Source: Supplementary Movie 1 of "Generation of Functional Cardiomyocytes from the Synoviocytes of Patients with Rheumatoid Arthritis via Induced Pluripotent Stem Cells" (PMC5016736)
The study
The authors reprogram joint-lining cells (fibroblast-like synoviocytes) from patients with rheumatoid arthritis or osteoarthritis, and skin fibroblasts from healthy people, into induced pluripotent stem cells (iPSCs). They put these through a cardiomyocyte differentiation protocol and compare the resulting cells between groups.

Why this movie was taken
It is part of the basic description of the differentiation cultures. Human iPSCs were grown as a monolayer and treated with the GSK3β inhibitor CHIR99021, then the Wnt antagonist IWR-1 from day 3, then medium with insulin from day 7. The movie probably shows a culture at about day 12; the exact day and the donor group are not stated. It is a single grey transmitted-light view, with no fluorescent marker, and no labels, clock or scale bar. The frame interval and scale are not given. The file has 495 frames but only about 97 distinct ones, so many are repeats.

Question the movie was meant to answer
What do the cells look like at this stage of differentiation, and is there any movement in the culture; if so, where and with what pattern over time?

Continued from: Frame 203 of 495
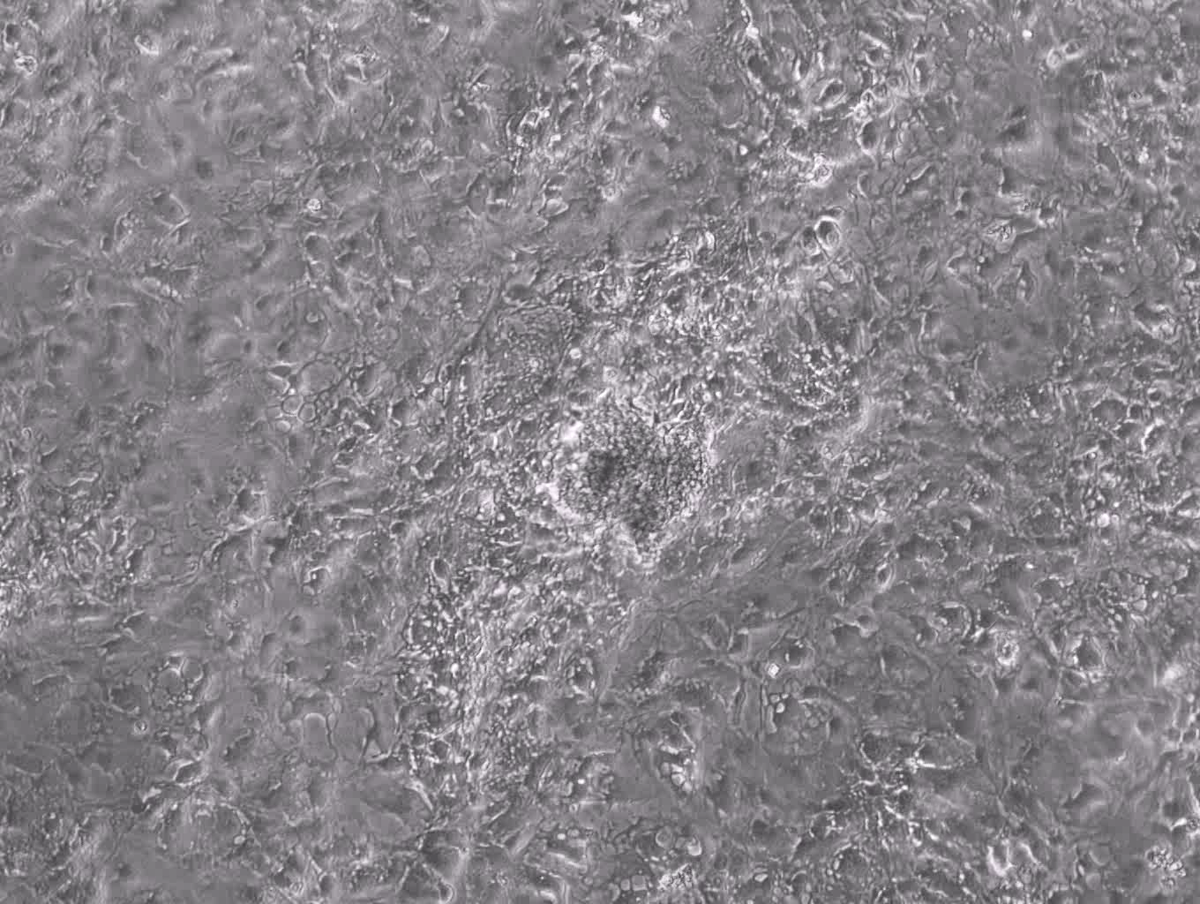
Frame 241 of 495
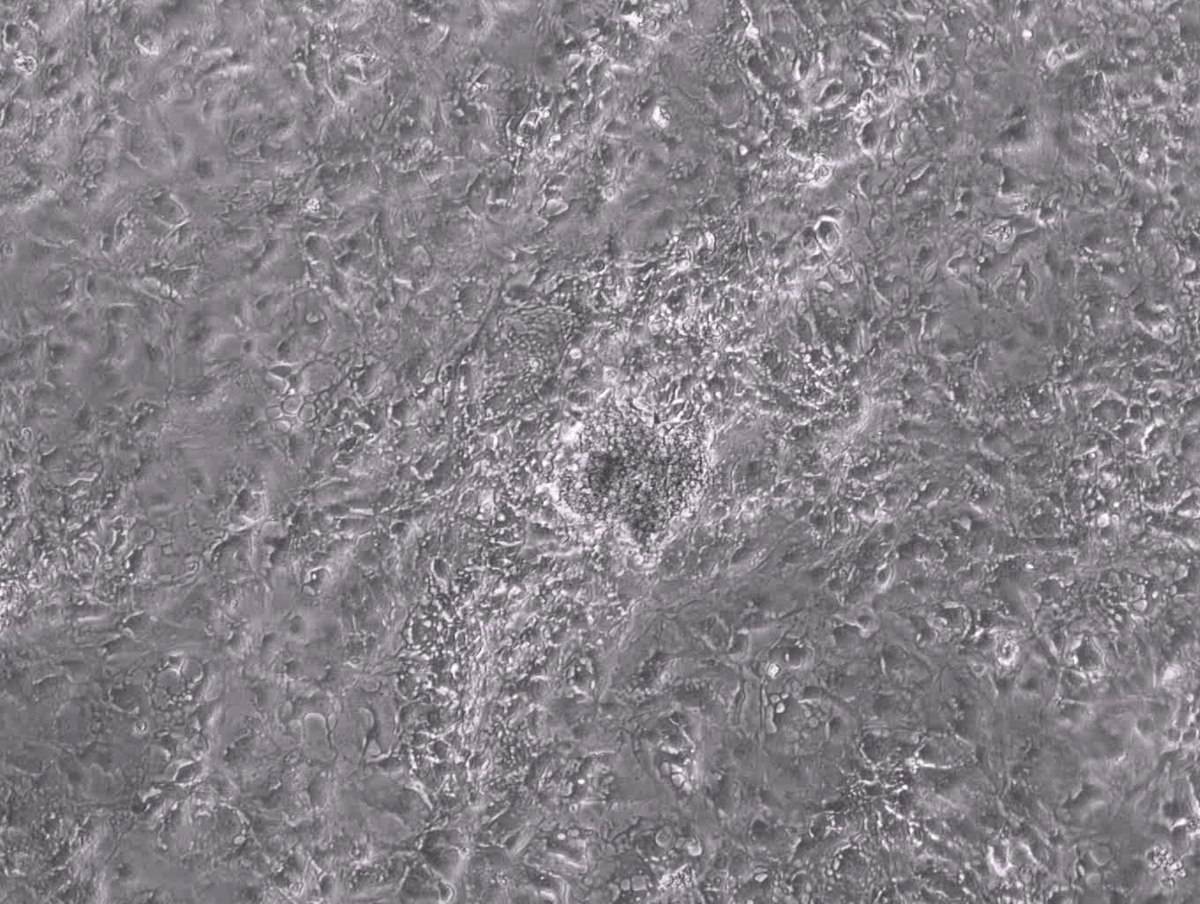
The mound goes through another rest and another full contraction. It is still slightly shortened to frame 213, fully relaxed from 214, slightly shortened again at 224, and strongly contracted from 235 to 241. The strong contraction takes about 1.3% off its projected area and includes the zone above the tip.

The stellate patch is shortened in the images held at 203–213 and 224–234 and close to rest at 235, so it and the mound again take turns. As the stellate patch shortens, the mound now moves less than it did in comparable images near the start, while the patch moves at least as much. If the two groups beat with a fixed delay, this could arise because successive images sample a slowly changing point in the beat; a real drift in their relative timing is the alternative. The sharper grain at frame 241 is shared by the whole sheet and is not a shape change.

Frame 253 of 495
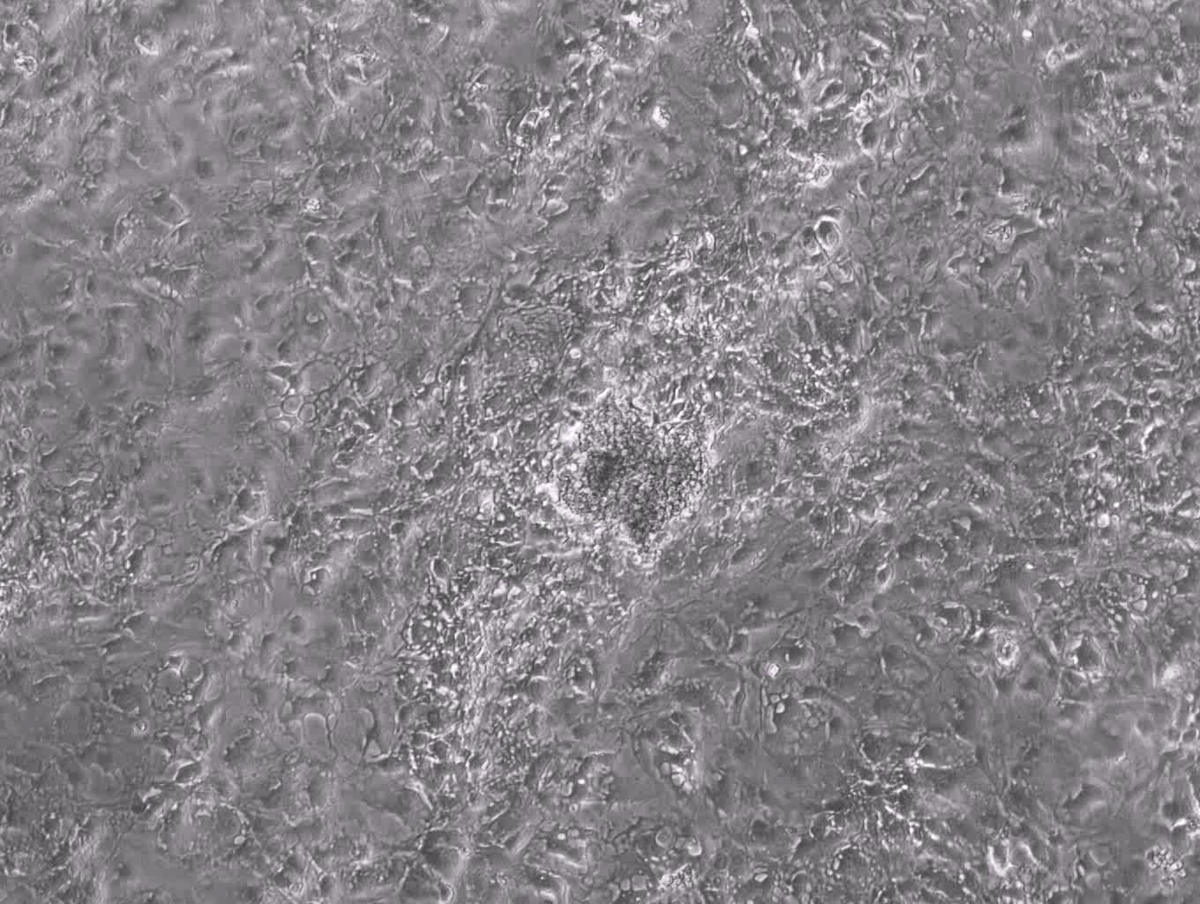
The mound relaxes in this interval. It remains contracted through frame 245, then at frame 246 its cells spread back to their resting positions and stay there to 253. Its projected area recovers by about 1.4%, with the tip zone lengthening too and the upper band moving back with it. The stellate patch is at or near rest on both sides of this step.

The return to the earlier resting arrangement is what elastic recoil would produce once calcium is cleared and cross-bridges detach, although calcium is not reported here. A migrating or compacting aggregate would not spring back to the same shape. The further texture change at frame 253 spreads across the whole sheet and moves no cells, so it is an image refresh and not another twitch.

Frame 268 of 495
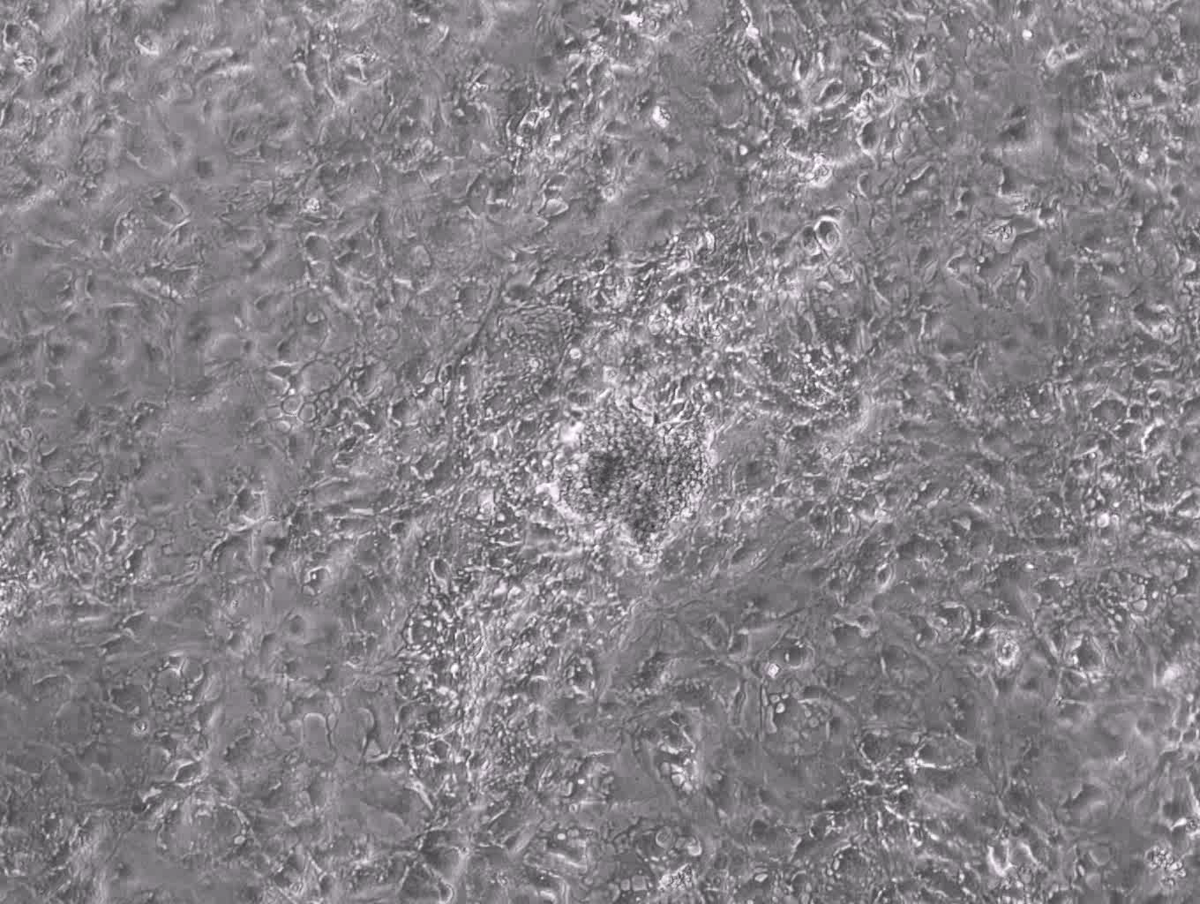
The two contracting patches take turns in this interval. At frame 257 the distant stellate patch shortens while the mound's body contracts only slightly and its tip zone is mildly stretched. At frame 268 the stellate patch has largely let go and the mound contracts fully, losing about 1.3% of its projected area. The upper band moves with the mound, while the flat cells past the tip and the small bright body among them stay still.

The stretched tip is what relaxed cells would show when neighbours in the same mound shorten first. The most economical explanation is cardiomyocyte groups that activate at different moments, either through slow conduction across poorly coupled cells or from separate pacemaker sites. This full contraction of the mound comes 33 frames after the previous one at 235.

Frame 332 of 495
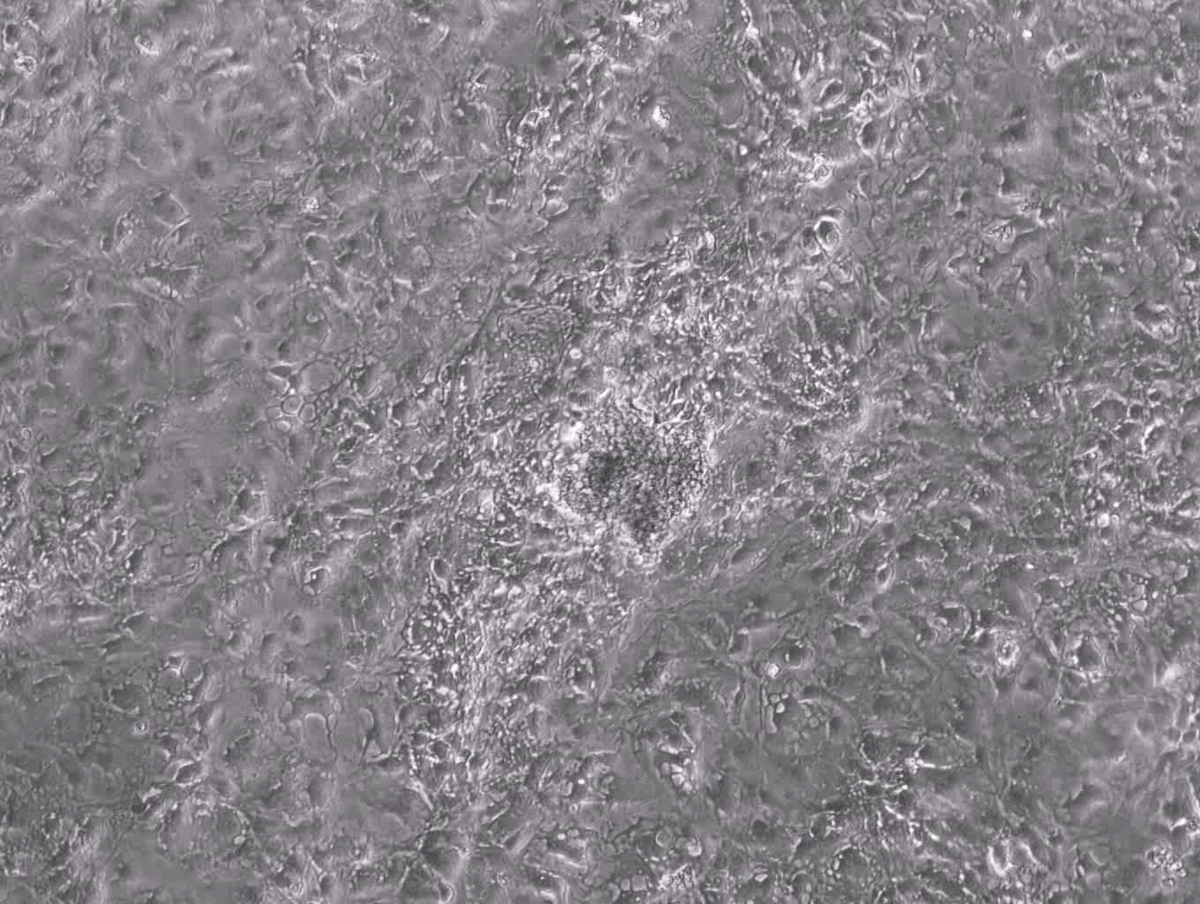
The mound now beats with a regular pattern. It is fully contracted from 268 to 278, relaxes at 279, contracts fully again at 300, relaxes at 310, and is contracting once more at frame 332. The contractions start 32 frames apart and each takes about 1.4% off the projected area, with full recovery between them.

In each cycle the image just before the full contraction, at 289 and at 321, shows the stellate patch shortened and the mound only slightly so. A second outlying patch, about four mound-widths away on the opposite side of the crowded band, shortens with the mound. Spontaneous pacemaking would give such repetition. That far patch could share its timing through an electrical link, but shared timing between two patches is not proof of one. Each cycle is represented by only three distinct images, so the apparent regularity could partly come from sampling, and beats may have been skipped.

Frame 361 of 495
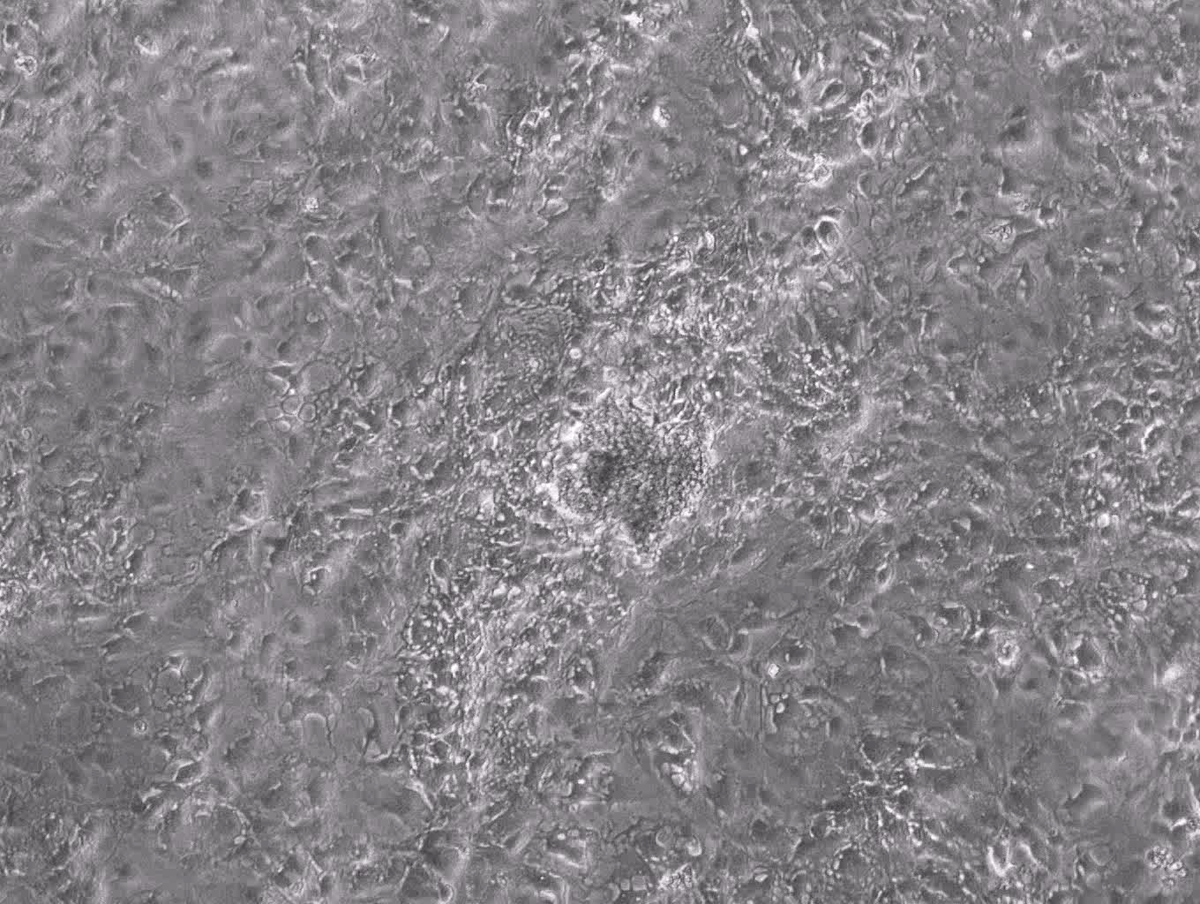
The mound relaxes and the stellate patch then takes its turn. The mound lets go at frame 342, its cells returning to the resting arrangement, and stays relaxed to 353. From frame 354 to 361 the stellate patch is shortened by nearly 1% of its projected area while the mound has shortened only by about 0.2%, with its tip zone slightly stretched. The far patch on the other side of the band has also returned to rest.

This repeats the relationship seen in the two previous cycles, so the offset between the cell groups is consistent and not a chance twitch. Probably the cells in the stellate patch are a separate cardiomyocyte group, activated earlier or later than the mound. The altered grain above the tip at frame 361 comes with a texture change across the entire sheet and should not be counted as a contraction.

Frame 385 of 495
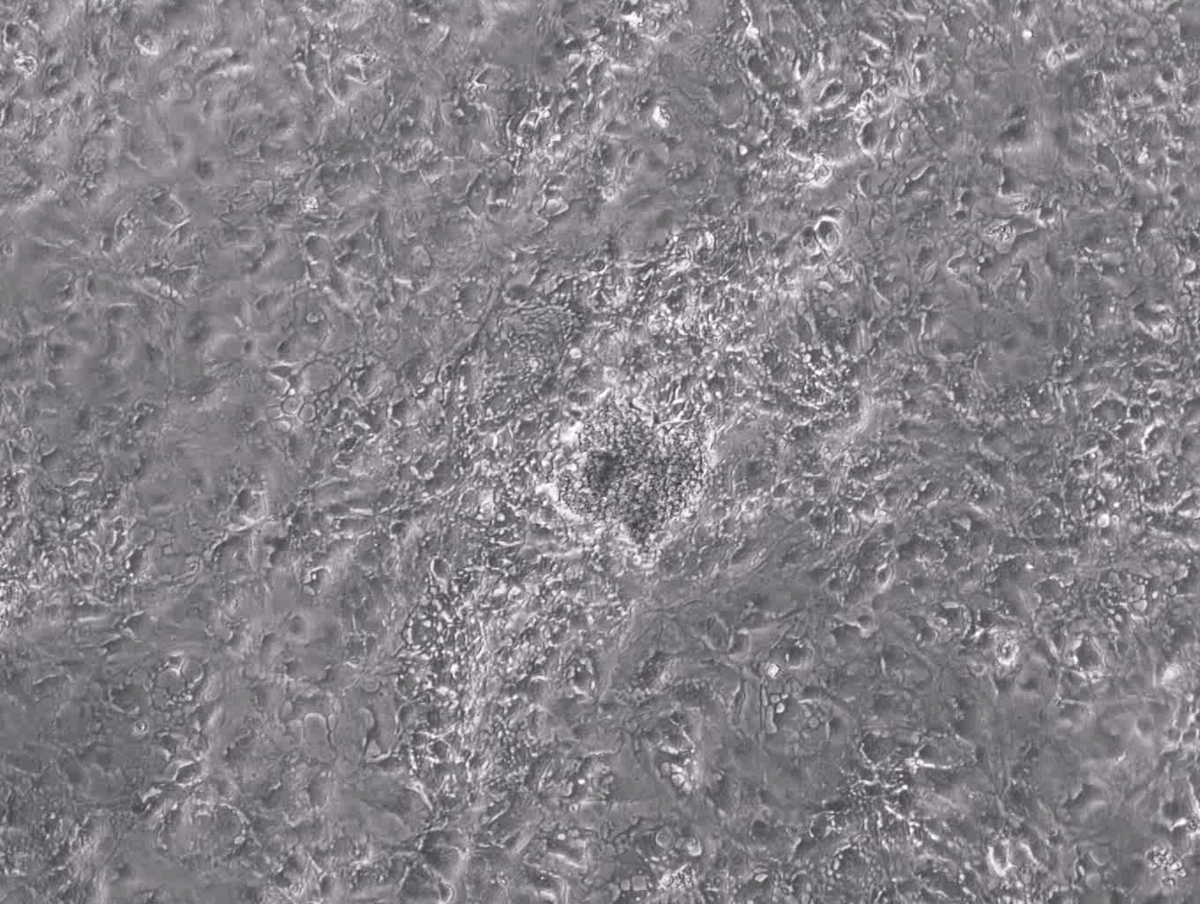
The mound completes another contraction and relaxation. It contracts fully at frame 364, is still drawn in through 374, and springs back at 375, remaining at rest to 385. Its projected area falls by about 1.4% and recovers completely. The upper band and the far patch move with it, while the stellate patch has let go of the shortening it showed at 361.

The contraction began 32 frames after the one at 332, keeping the established spacing. The darker, crisper grain at frame 365 belongs to the contracted mound and therefore marks shortening rather than recovery; relaxation comes ten frames later. The flat cells past the tip remain in place throughout. Probably the calcium-triggered force is taken up within the thick, crowded tissue, with little reaching the thin sheet.

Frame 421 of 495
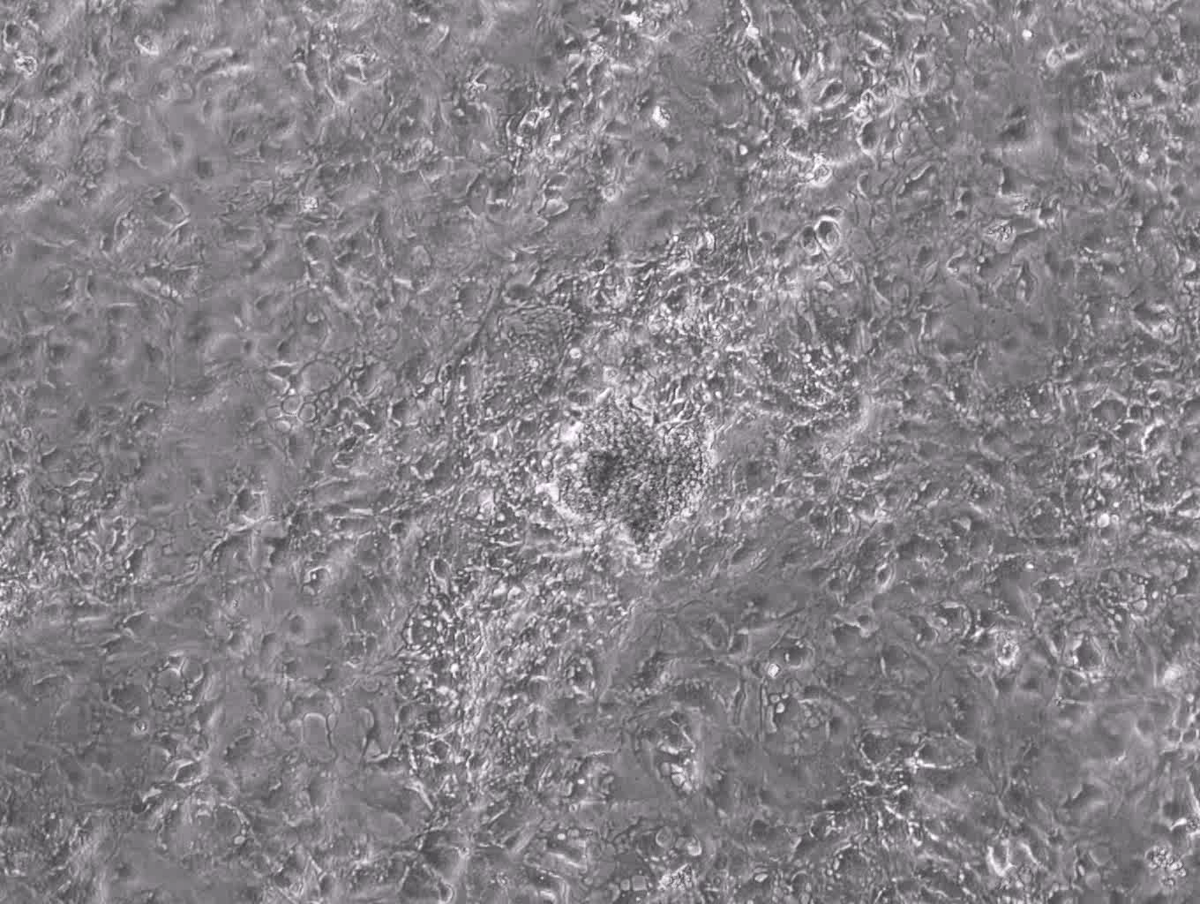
The mound beats once more and relaxes in this interval. At frame 386 the stellate patch shortens while the mound barely moves. At 397 the mound contracts fully, losing about 1.6% of its projected area, and at 407 it returns to rest. At 418 the stellate patch shortens again and is still shortened at frame 421, with the mound close to its resting shape.

The full contraction came 33 frames after the one at 364, so the pattern holds: stellate patch, mound, rest. It is the order of the images that repeats; if beats were skipped between images, the true order within a beat could be the reverse. The upper band and the far patch still follow the mound. If this spacing continues, the mound should contract again at about frame 429.

